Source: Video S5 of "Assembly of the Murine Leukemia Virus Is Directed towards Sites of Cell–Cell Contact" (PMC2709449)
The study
The authors use spinning disc confocal microscopy (3D stacks over time) to follow single fluorescent MLV particles in living virus-producing cells, alone or cocultured with uninfected target cells, and record where and when particles form and how they move.

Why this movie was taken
It is one of several examples of a producer cell in coculture with a target cell. Producers are HEK293 cells transfected with MLV GagPol, Env, genome, Gag-YFP (red; labels the viral structural protein, diffuse or as spots) and dynamin2-CFP (green). Targets are rat XC cells expressing the MLV receptor mCAT1-CFP (also green). The paper uses accumulated green signal to mark cell-cell contact zones. Left panel: red only; right panel: red and green merged. Imaging began about 1 h after coculture started. A clock is printed, starting at zero; the frame interval is not given here and no scale bar is visible. The last frame is not a time point: it overlays all frames, and its clock reads 88:88:88.888.

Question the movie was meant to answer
Where on the producer cell do new Gag-YFP spots appear over time, and is their distribution related to the position of the neighbouring cell?

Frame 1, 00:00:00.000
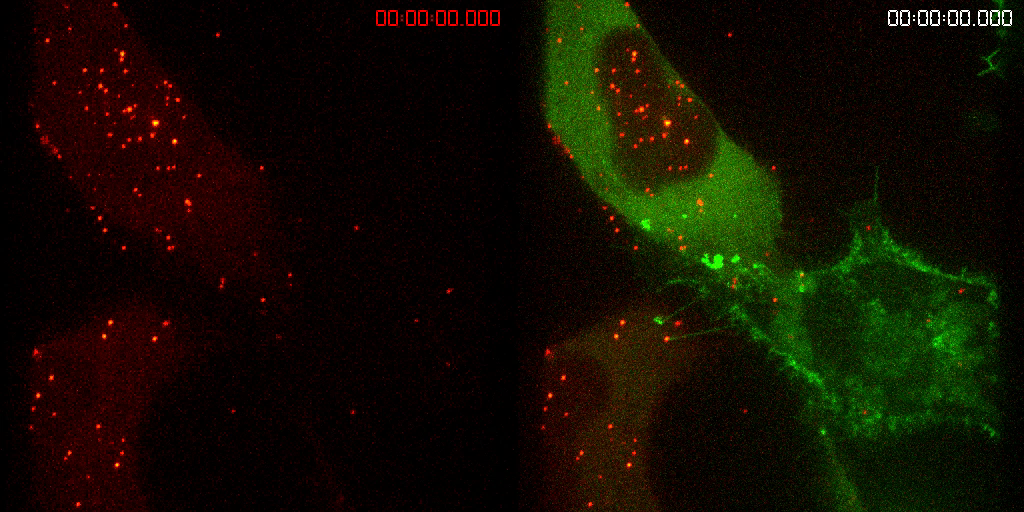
A retroviral producer cell is meeting a cell its virus can infect. Gag is made in the cytosol, binds membranes through its myristoylated N-terminus and multimerises, so a new virus particle should register as diffuse Gag-YFP condensing into a spot. From earlier work, Env on the producer surface binds mCAT1 on the target, which can hold the two membranes together. The experiment asks whether Gag then assembles all over the producer or preferentially where it touches the target.

About an hour into coculture, the contact is already established. The upper producer has a dynamin2-CFP-filled cytoplasm that outlines its nucleus, and its lower end meets an XC cell whose mCAT1-CFP marks ruffled edges and thin protrusions. Dense CFP clusters lie at this junction, probably receptor gathered by Env, although dynamin2 carries the same tag. Two target protrusions also reach the dimmer lower producer, one ending at a Gag spot.

Gag spots are not yet concentrated at the contact. Many lie over the nucleus, probably on the membrane above or below it if this is a projected stack, and others line the edge away from the target; only a few sit near the junction. Diffuse Gag remains available for assembly. These existing spots are the baseline, and one frame cannot tell when or where they formed.

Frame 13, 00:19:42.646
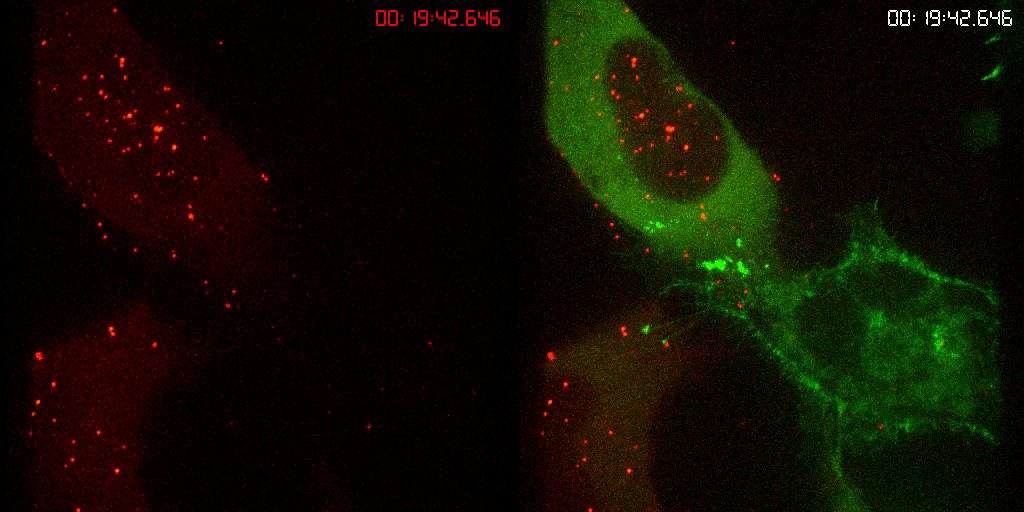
The contact has held for 20 minutes, but Gag is not yet building up there. Most spots over the upper producer's nucleus keep nearly the same arrangement, as expected of particles held at the membrane or slow to leave it, and they show little sign of a wave of new assembly. The spots at the junction change position from time point to time point and stay at about ten, so they could be mobile particles, new ones or both.

The clearest change in Gag is on the other side of the cell. The edge away from the target starts crowded with spots and loses about a quarter of them, from roughly fifteen to eleven, most visibly towards 20 minutes. The cytoplasmic edge beside them stays equally sharp, so a shift of focus alone is an unlikely cause. Particles may be released or slide away along the membrane, but none is followed leaving.

The CFP clusters at the junction persist but rearrange, and the smaller one farther along the producer's edge breaks into fainter pieces by the end. A target protrusion keeps its CFP-rich tip on the lower producer, which fits stable adhesion, probably through Env–mCAT1 binding. Contact alone has therefore not visibly redirected assembly so far.

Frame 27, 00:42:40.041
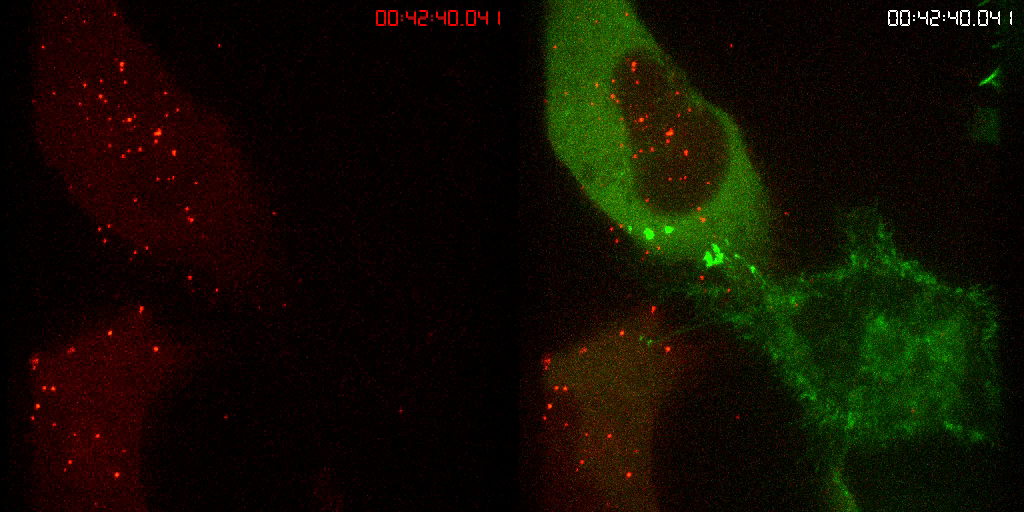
The contact is being remodelled on the receptor side, while Gag still does not clearly gather there. The scattered CFP patches at the junction draw together into a denser cluster, and by about 34 minutes a CFP-rich strand runs from it toward the target cell. The smaller patch along the producer's edge re-forms as two compact, bright bodies, so its fragmentation was temporary. Env probably keeps gathering mCAT1 here, but the compact bodies could also be receptor-rich target membrane taken up by the producer, or dynamin2 structures; the shared tag cannot separate these.

Gag spots across the contact stay at about eleven, with no sustained net gain, and the group over the nucleus largely holds its arrangement. The upper producer's far edge goes on losing spots, to about half its starting number, so Gag there is thinning before any gain at the contact.

The lower producer shows that assembly need not face the target. On its far side a new spot brightens over about 3–5 minutes around 38–41 minutes and then stays fixed, as an assembly site would. Another spot appears late at its upper tip, but it could have moved there. The target protrusion still reaches this cell, though its CFP-rich tip has dimmed.

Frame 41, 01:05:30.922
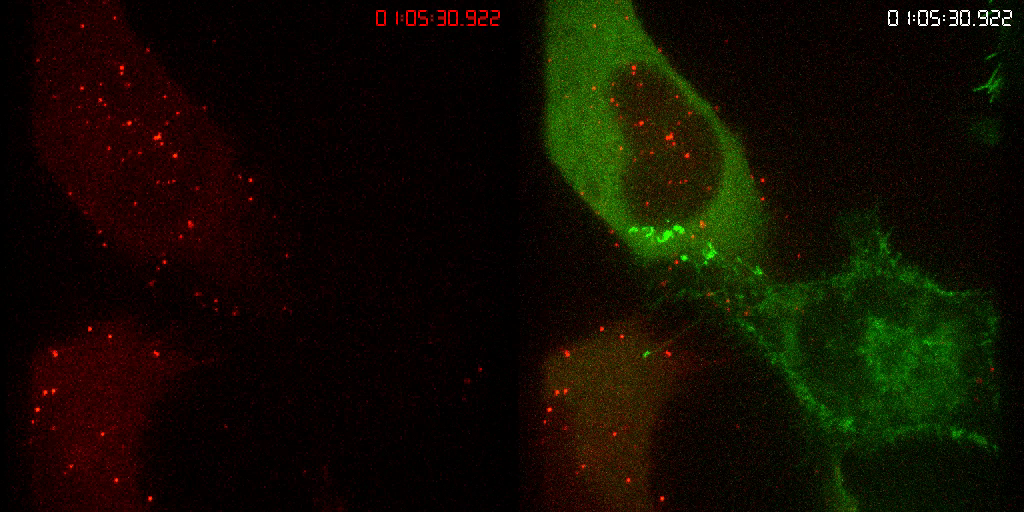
Gag spots are now starting to accumulate at the contact, though modestly. From about 50 minutes, several small, mostly dim Gag-YFP spots populate the zone where the upper producer's lower end meets the target's fringe, and the count there averages about thirteen, against ten or eleven before. Their dimness fits young assembly sites still recruiting Gag, but some lie over target membrane and could be mobile or transferred particles. The group over the nucleus keeps its arrangement while slowly thinning, so the gain is local.

Assembly is not confined to the contact. On the lower producer's lower flank, well away from the target protrusion, a faint spot appears at about 57 minutes, brightens in place over about 8 minutes and stays, which closely resembles Gag multimerising at a fixed site. On the upper producer's flank, a long-standing spot is joined by a second by about 54 minutes, and both persist outside the CFP-marked contact.

The dense CFP cluster at the junction loosens into smaller pieces while the group beneath the nucleus grows into a row of bright patches. Receptor-rich membrane may be moving inward, though local clustering or dynamin2 could look the same. On the lower producer, the late spot at its tip has gone, so it was probably mobile; the protrusion's CFP-rich tip brightens again, showing that this adhesion persists.

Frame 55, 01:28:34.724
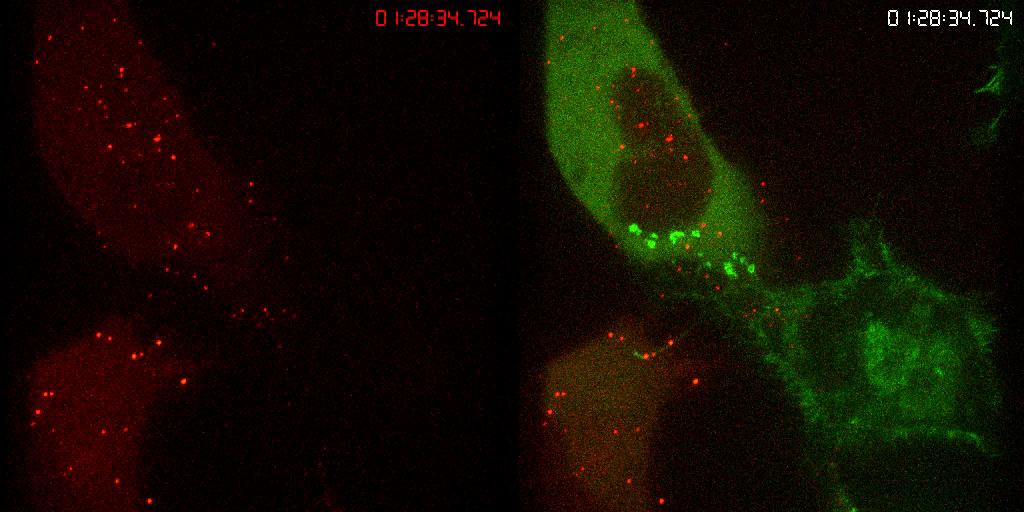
The lower producer now shows Gag assembling on the side that faces the target. On its flank facing the XC cell, a faint Gag spot appears at about 75 minutes, brightens in place to a plateau by about 84 minutes, and then stays fixed. A particle drifting in would more likely arrive at full brightness, so this fits Gag multimerising at one membrane site; HIV-1 Gag takes a similar 8–9 minutes to reach 90% of a full particle (PMC2766258). A second bright spot comes to coincide with the CFP-rich tip of the target protrusion by about 84 minutes, and smaller spots lie beside it. Env–mCAT1 adhesion may favour assembly there, although capture of a finished particle is also possible.

At the upper producer's contact, Gag shifts toward the target. Spots over the XC cell's fringe roughly double, from about four to eight, between 70 and 85 minutes, while those along the producer's lower margin fall from about nine to five. Movement or transfer of particles explains this better than new assembly alone. The group over the nucleus keeps its arrangement.

The CFP strand at the junction gives way to compact bodies within the producer's end, and those beneath the nucleus become more discrete. This fits uptake of receptor-rich membrane, since cells expressing MLV Env are known to take in fragments of mCAT1-bearing target cells (PMC4717186), but dynamin2 clustering remains possible.

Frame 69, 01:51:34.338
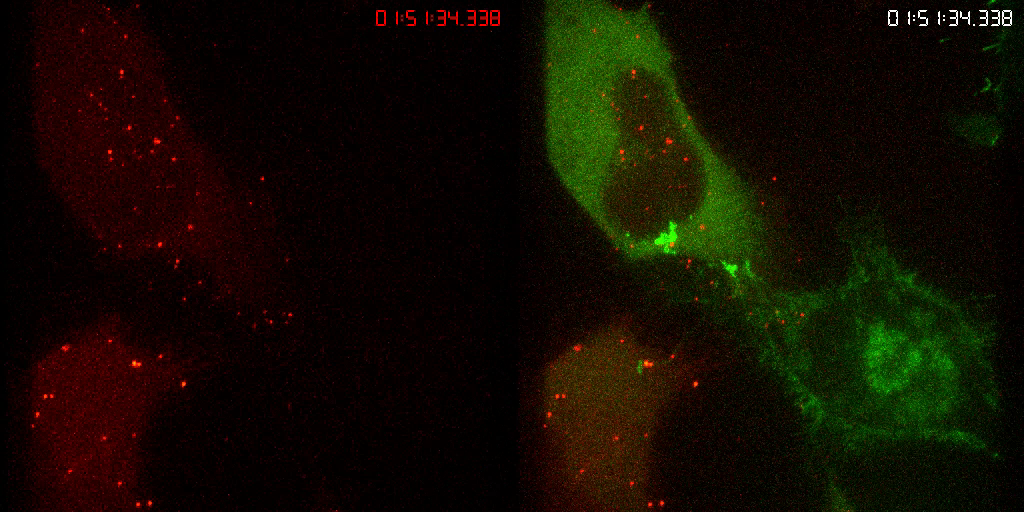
Gag is rising again along the upper producer's contact margin while the receptor-rich structures above it coalesce. The spots along its lower margin roughly double, from about six at 88 minutes to eleven or twelve between 98 and 110 minutes, then ease back to about nine. No gain appears over the nucleus, so the rise is local, through new assembly, arrival of particles from nearby, or both. Those over the target's fringe hold at about six, and a few look brighter late on.

The CFP bodies beneath the nucleus gather into two groups by about 92 minutes and end mostly as one dense aggregate. Such merging fits clustering or fusion of internalised, mCAT1-bearing membrane, though dynamin2 remains an alternative. From about 100 minutes a Gag spot overlaps this aggregate, perhaps virus bound to receptor and taken up with it, or simply lying above or below. The junction cluster keeps contracting and loosening.

On the lower producer, two or three bright Gag spots stay beside the protrusion's CFP-rich tip, shifting and briefly merging, as if tethered to that adhesion. The flank spot stays put, supporting a fixed assembly site. Spots also gather along this cell's far upper edge, so Gag is not restricted to contacts.

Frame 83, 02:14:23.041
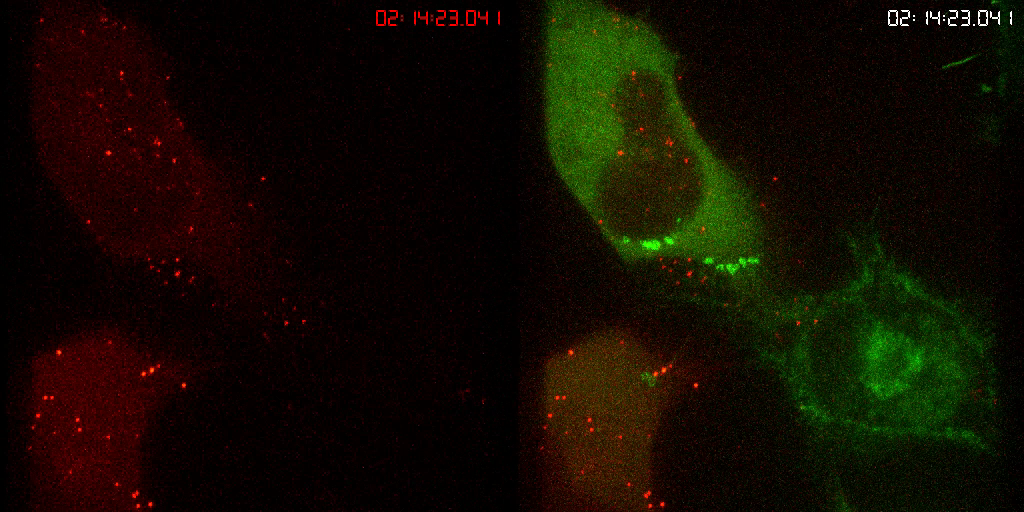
Gag at the upper producer's contact is now drawing together into a compact cluster. From about 2 h 06 min, small Gag-YFP spots crowd the strip along its lower margin, between the two CFP groups, and by 2 h 14 min they form the tightest cluster seen there so far. The number along the whole margin, about ten, is no higher than at 1 h 40–50 min, so gathering of particles already at the contact explains this at least as well as a new burst of assembly. Spots over the nucleus do not increase, so whatever draws Gag together acts at the contact. Most of these spots lie beside the CFP patches rather than on them, so the gathering is tied to the contact zone, not to the densest receptor clusters.

The junction CFP spreads into a row of patches, with faint strands toward the target around 2 h 03–11 min, consistent with a broadening adhesion. The aggregate beneath the nucleus separates again, so its earlier merging was reversible clustering rather than lasting fusion.

On the lower producer, Gag spots string out along the target protrusion, then regroup near its tip. They probably ride the bridge, as MLV does along protrusions of other cells, but no crossing is seen. The flank spot remains fixed.

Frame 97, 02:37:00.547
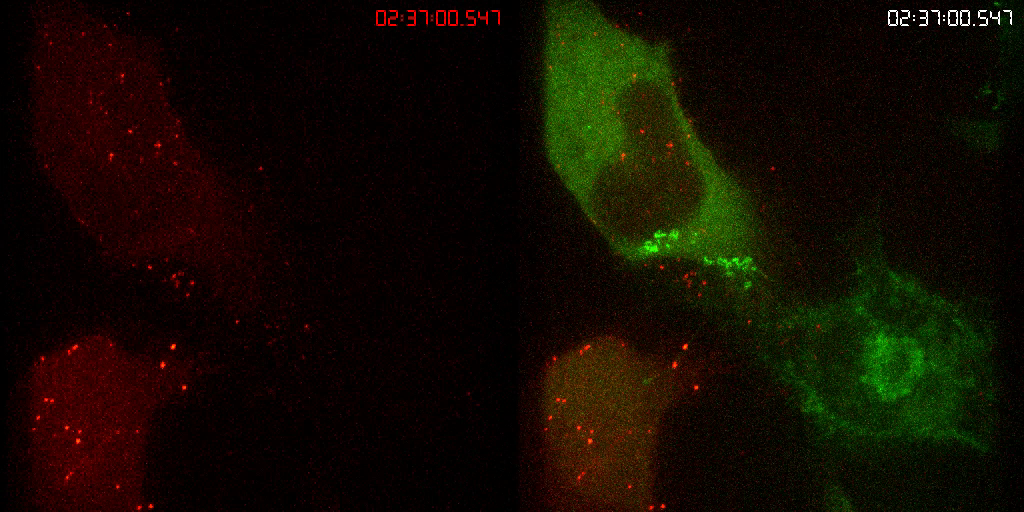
The lower producer's Gag is now moving out along the target protrusion, in steps. The spots edge forward at about 2 h 16–19 min, hold until 2 h 27 min, then the two brightest advance toward the XC cell and the leading one clears the cell's edge by 2 h 37 min. The CFP-rich tip dims sharply at about 2 h 29 min, in the same step as this advance, so the adhesion may be letting go as the particles leave. A faint remnant of the tip stays in place while the spots move on, which favours transport along a still-anchored protrusion over wholesale withdrawal. In other cells, MLV bound to protrusions is carried toward the cell body by actin flowing back from the tip, with mCAT1 clustered beneath it (PMC2518865); the direction here fits, since the protrusion belongs to the target. Neither spot has reached the target body. The flank spot stays fixed, so it is not carried by this bridge.

At the upper producer's contact, the Gag cluster is tightest at about 2 h 24 min and then becomes slightly sparser; new assembly may be balanced by particles leaving or moving out of focus. The junction CFP contracts and then spreads again with strands toward the target, while the group beneath the nucleus breaks into smaller pieces, continuing its reversible clustering.

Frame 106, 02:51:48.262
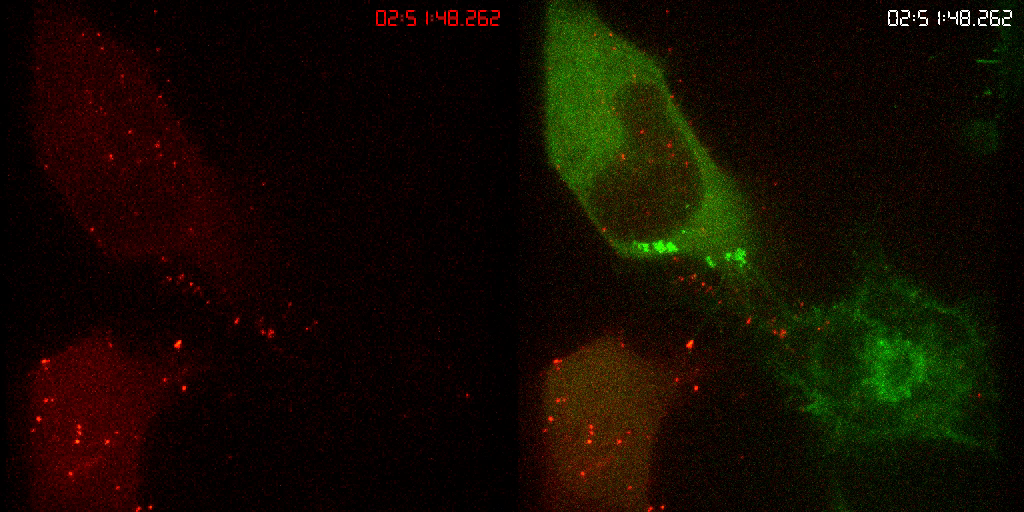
Virus at the upper producer's contact is spreading toward the target, and one particle probably completes the crossing. A Gag spot sits on a CFP-bearing strand off the producer's end from about 2 h 39 to 2 h 45 min; in the next stack the strand position is empty and a similar spot lies farther along, beside the XC cell's edge, where it stays. The gap between stacks leaves the link likely rather than certain. Below this strand, the compact Gag cluster loosens from about 2 h 45 min into a line of small spots. By 2 h 52 min the line nearly continues to the target's edge, where a previously faint group becomes brighter. Movement along target membrane probably accounts for the line, but the edge group brightens only in the last stack, so clustering or a focus change could explain that part.

On the lower producer, the leading Gag spot has almost stalled on the bridge. The trailing spot first slips back toward the producer, until about 2 h 42 min, then turns and nearly merges with the leader by 2 h 48–52 min, by which time the tip's last CFP has gone. Such independent, reversing movement weakens the idea that a withdrawing protrusion pulls both along. The flank spot remains fixed.

The CFP group beneath the nucleus condenses again, and some junction patches look looped, which fits receptor on vesicle membranes but does not prove uptake.

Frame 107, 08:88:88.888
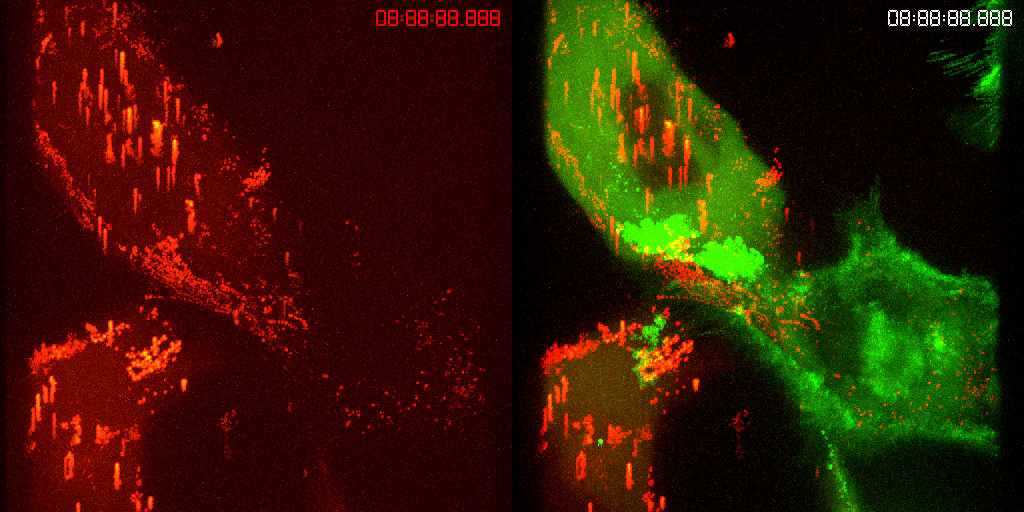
Summed over the whole movie, Gag's activity is strongly biased toward the target but not confined to it. A dense band of Gag-YFP positions runs from the upper producer's lower margin to the XC cell's edge, fitting the local gains seen after about 50 minutes. The overlay marks every place a particle has been, so one mobile particle leaves many marks and a fixed one few; the band reflects assembly and movement together. Spots over the nucleus leave parallel streaks, as in the lower producer, so they sat fixed at the membrane while the whole sample drifted. Gag also lines the upper producer's far edge, where most spots belonged to the start and were later lost, and one flank patch.

The lower producer's Gag positions fan out around the protrusion's CFP-rich tip and line its upper edge. The scattered positions over the target body do not show delivery: two or three such spots were already there at the start, their number does not rise, and similar spots occur over cell-free ground, so many are probably loose particles. The two CFP accumulations stay at the producer's contact end, with most Gag beside them, supporting a link to the contact zone as a whole rather than to the densest CFP clusters.

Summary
A virus-producing cell supplies diffuse Gag-YFP, which condenses into spots at its membrane, while Env on its surface probably grips mCAT1 on the target (known from other work). At the start, the contact already carries dense CFP clusters, but most Gag spots lie over the upper producer's nucleus and along its far edge. For about 45 minutes the CFP clusters remodel and the far edge loses half its spots, without a sustained Gag gain at the contact. From about 50 minutes small, dim spots build up there, unevenly: some shift onto the target's fringe by 85 minutes, the producer's margin gains again at 1 h 38–50 min, and from 2 h 06 min spots draw into the tightest cluster, without a higher total. After about 2 h 45 min this loosens into a line toward the XC cell, and one spot probably passes from a CFP strand to the target's edge. On the lower producer, a flank spot facing the target brightens in place at 75–84 minutes, but two others do the same away from the target. Bright spots at the target protrusion's tip move out along it, mainly from 2 h 29 min, as the tip's CFP dims, and stop short of the target body.

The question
The movie answers it partly. On the upper producer, new Gag spots favour the side nearest the target: of about 26 new spots that lasted at least eight stacks around this cell, about 18 arose along its lower margin or the target's fringe and only two over the nucleus, whereas at the start about 33 such spots lay over the nucleus and six in that zone. The overlay (88:88:88.888) shows the same bias as a dense band. The frames at 00:42, 01:51 and 02:37 show it developing, while spots over the nucleus are mostly older and fixed. Two limits apply. New spots include arrivals as well as assembly, and the overlay marks every place a particle has been, so mobile particles inflate the band. And the bias is not absolute: on the lower producer, in-place brightening that resembles assembly occurs on its far side (38–41 min) and lower flank (57–65 min) as well as facing the target.

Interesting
1. Gag spots build up beside the densest CFP patches, not on them. Those patches may be receptor already taken into the producer, as happens to target fragments in cells expressing MLV Env (PMC4717186), leaving the surface contact as the assembly site. I am moderately sure of the separation but unsure of its cause. Differently tagged dynamin2 and mCAT1, plus a surface-only receptor label, would test it.

2. In the target, CFP gathers into a ring-like central compartment, clear by 01:51 and 02:37, while the cell's edges dim. Receptor could be leaving the surface, perhaps with bound virus. Bleaching or a focus shift could contribute, so confidence is low. Surface-labelled mCAT1, with Env-negative producers as a control, would test it.

3. Gag away from the contact declines as the contact gains. The far edge falls from about fourteen spots to two or three, though the cell's edge stays sharp. Over the nucleus the count falls by about half, mostly by fading in place. Far-edge virus may be released or may move toward the contact, and nuclear-side virus may simply bleach or leave focus. I am confident of the far-edge loss but not of its cause. Faster imaging that follows single particles along the membrane, with a bleaching control, would separate these.

